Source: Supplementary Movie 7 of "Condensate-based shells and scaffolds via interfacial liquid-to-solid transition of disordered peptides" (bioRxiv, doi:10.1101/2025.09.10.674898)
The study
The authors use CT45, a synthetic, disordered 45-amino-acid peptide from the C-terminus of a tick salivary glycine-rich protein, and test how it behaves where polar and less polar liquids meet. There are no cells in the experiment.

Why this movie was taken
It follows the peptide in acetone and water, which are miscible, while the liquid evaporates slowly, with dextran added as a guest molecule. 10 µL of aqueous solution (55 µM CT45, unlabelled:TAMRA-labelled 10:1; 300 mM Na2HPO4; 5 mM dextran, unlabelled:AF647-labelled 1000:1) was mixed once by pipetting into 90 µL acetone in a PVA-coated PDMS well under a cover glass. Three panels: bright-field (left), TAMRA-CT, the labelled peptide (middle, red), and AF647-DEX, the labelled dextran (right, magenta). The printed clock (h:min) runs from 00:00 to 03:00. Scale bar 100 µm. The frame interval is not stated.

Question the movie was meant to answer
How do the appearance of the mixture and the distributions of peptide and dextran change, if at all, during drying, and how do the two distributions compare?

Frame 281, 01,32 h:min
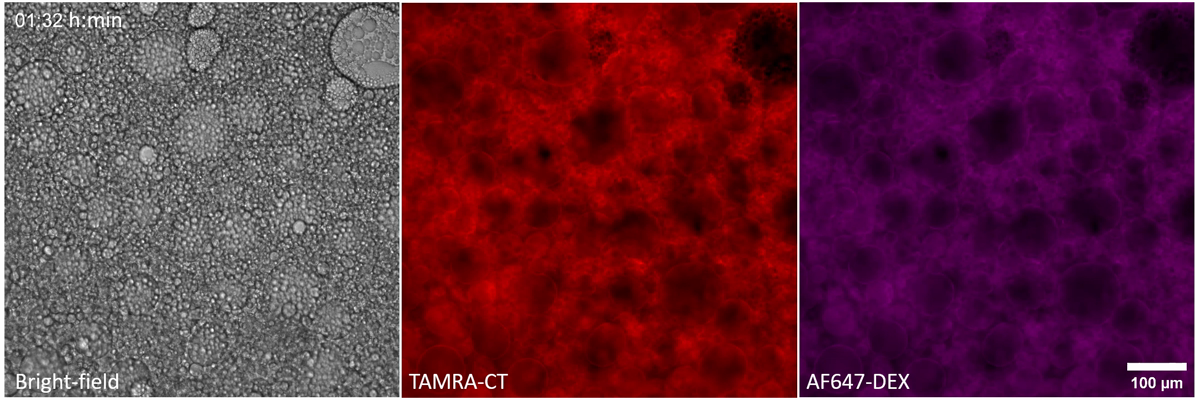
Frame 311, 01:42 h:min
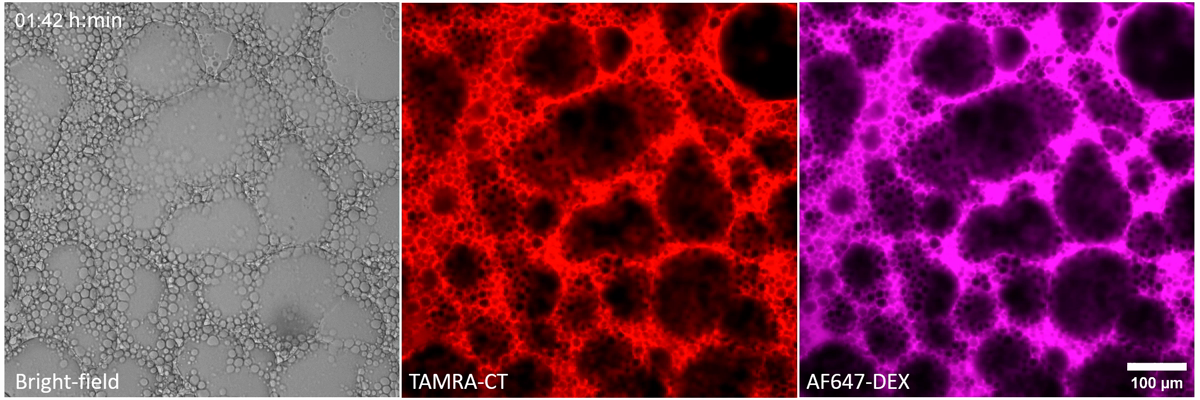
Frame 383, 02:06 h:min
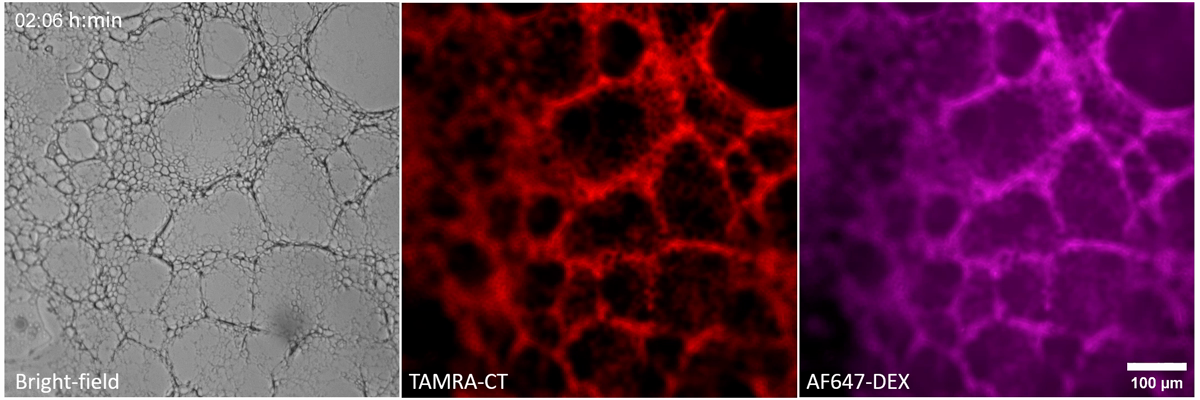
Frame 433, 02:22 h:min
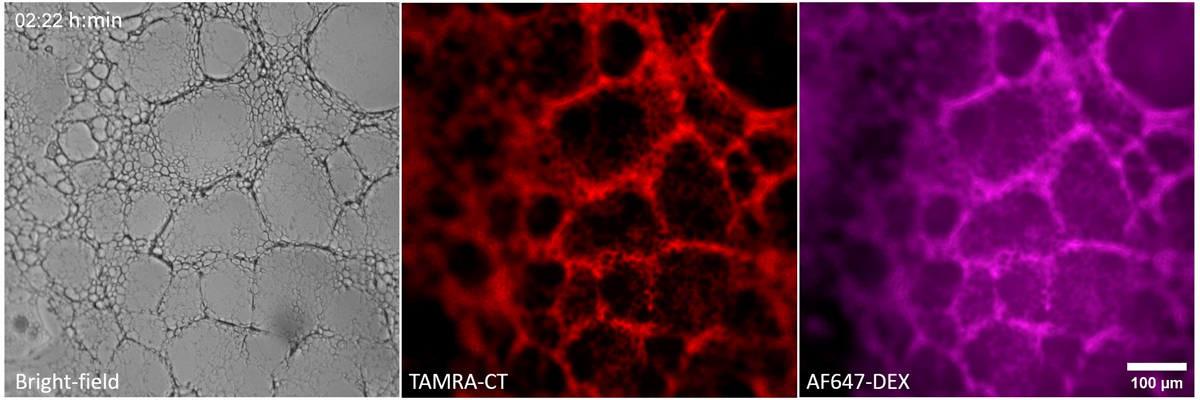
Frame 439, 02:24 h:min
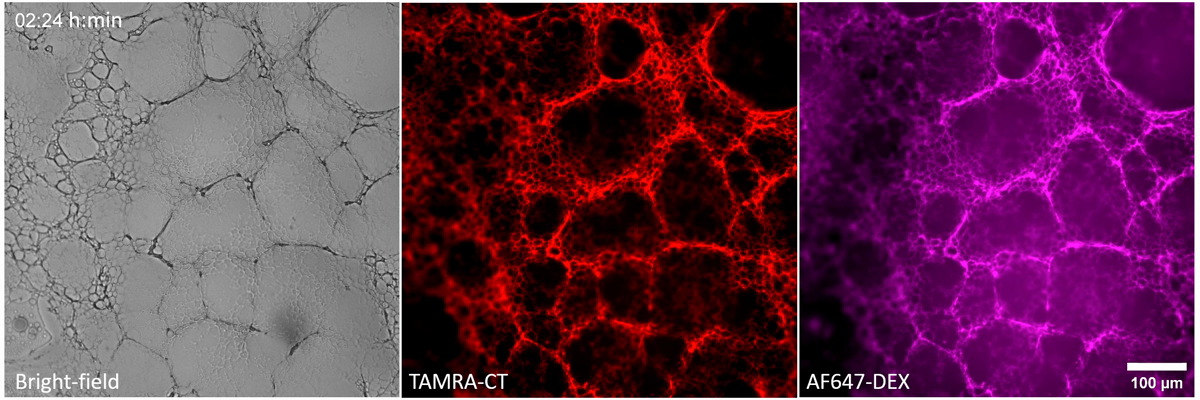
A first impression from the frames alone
Two origins of compartment appear to leave two different wall types in the final scaffold. Frames: the upper-right round body and a chain of smaller bodies near the top come into view as new, strongly contrasted, droplet-coated objects around 01:18-01:26. They appear to become the round and egg-shaped compartments, which end with smooth, continuous walls and almost no CT45 speckle. The central and lower compartments lie roughly where large droplets had sat for over an hour. They end with ragged, honeycombed edges, speckled interiors and angular outlines. The notes treat all compartments as one class. Inference: the late bodies may be vapour bubbles or a fresh solvent-rich phase with a clean labelled skin, while the older compartments grew by fusion of droplets coated with smaller droplets. The final texture would then record how each void formed. Position is the only evidence of lineage, and depth differences could mimic the contrast.

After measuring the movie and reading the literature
Two late-appearing cavities dry with least peptide speckle
As a peptide-coated emulsion dries, two of 25 measured cavities, both grown from bodies that appear after about 78 minutes, keep the least peptide speckle inside, but a two-origin rule is not established, and our own explanation, early clearing of small droplets, fits only the larger one.

The test that matters most, a z-stack or a second field, does not exist, and our preferred mechanism failed for one of the two cavities. What remains is a small observation.

A drying acetone-water emulsion coated with the CT45 peptide sets into a skeleton around cavities. For over an hour old droplets sit still. Between two exposures 2 min apart, near 01:18, a bright, dark-rimmed body appears at the upper right, and smaller ones follow near the top. Followed by eye, two fuse into the egg-shaped cavity and one joins the large one. There is no drift.

These 2 of 25 scored cavities end with the least CT45 speckle: 2.6 and 5.1, against a median of 14.8 and a minimum of 9.2. They rank lowest at both focal settings, although after refocusing the egg only ties. Dextran agrees at 317 and 323, less well elsewhere. Smooth walls are not shared: the large cavity ranks 16th of 25 in roughness, the egg first. Clipping exaggerates the emptiness of the large one.

The proposed rule, that origin sets the wall, is not supported. One of three scored late lineages, a body inside an old droplet, ends in the ragged central cavity. Among the other 23 cavities, overlap with an old droplet does not predict speckle, though only four had little overlap. In Supplementary Figure 10, with a different recipe, an old droplet becomes a clean void.

The alternative is that texture records how far small droplets were cleared before the mesh set, about 01:44. The large cavity fits: 44% clear at 01:38, when ragged ones are 0-7% clear. Across the other 23, more droplet texture then goes with more CT45 speckle (rho 0.54), and within 8 of 8 large cavities the same holds from place to place, without a control for distance to the edge. But the egg is 0% clear at 01:40, opens among the last, and still ends second cleanest; and dextran speckle at 323 follows neither opening time nor droplet texture at 299-311. So clearing is a partial account, at about 0.4, and the egg is unexplained. That the droplets lie between void and glass is inferred. Gas is unlikely but not excluded.

The paper describes shell fusion and cavities of varying size, not this difference; Figure 5d shows only a central crop. Among papers opened, the nearest is work on arrested coalescence in synthetic emulsions. Two cavities in one field make this a modest lead.

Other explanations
1) Late, non-resident origin gives a clean void (first reader). For: 2 of 2 scorable late voids outside old droplets are the cleanest, including the egg that clearing fails to explain. Against: a late body inside an old droplet, (148,154), joins the ragged central cavity, so 1 of 3 scored late lineages ends ragged; among the other 23, resident overlap does not predict speckle (>0.5, n=15, median 14.8; <0.2, n=4, median 14.6; p=0.74; too few to exclude an effect); in Supplementary Figure 10 a droplet present at 0 min becomes a clean void, with PVA in solution. About 0.2.
2) Depth or focus. Against: low CT45 speckle at both focal settings. For: no z-stack; left of field stays blurred; the egg's bright-field texture is ordinary. About 0.2.
3) Vapour bubbles. For: sudden, dark-rimmed, growing. Against: droplets seen undistorted through the body; dextran haze rises as in the central cavity (24.5 to 92.3 against 31.8 to 99.0, frames 345-433), which widefield glow could mimic. Says nothing by itself about final texture. About 0.1.
4) Clipping or chance choice of two voids. Against: less clipped dextran at 317-323 agrees. About 0.1.

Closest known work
PMC9476866 (opened; nearest): particle-stabilised emulsions, large droplets covered by small ones, arrested coalescence linked to large interconnected pores. Same: incomplete fusion of droplets shapes pore texture. Different: synthetic polymer, no drying time course. Left as new: only that 2 of 25 voids in one peptide scaffold appear late and end with least speckle.
Not opened, abstract opening only: PMC7483418 (drying emulsion drops, droplet-depleted zones); PMC11794139 (parent tick protein condensates); PMC10847435 (evaporation-driven coacervate compartments).
No paper linking time of void appearance to wall texture was found in six searches.

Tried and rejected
Early clearing as the cause for both voids: failed for the egg. A first resident-droplet detector missed the obvious central droplet and its overlaps were discarded, including the first overlap correlation; a ring-template detector found 6 of 6 control droplets but hit its 60-hit cap, so resident classes are approximate. Wall roughness does not separate the classes. Area does not explain speckle (rho -0.09 in the other 23). Automatic left-rim tracking failed after 281. Late bodies at (210,8), at the top edge, and (136,382), beside the printed label, could not be scored. Missing and not runnable here: z-stack, replicate field, blind scoring.

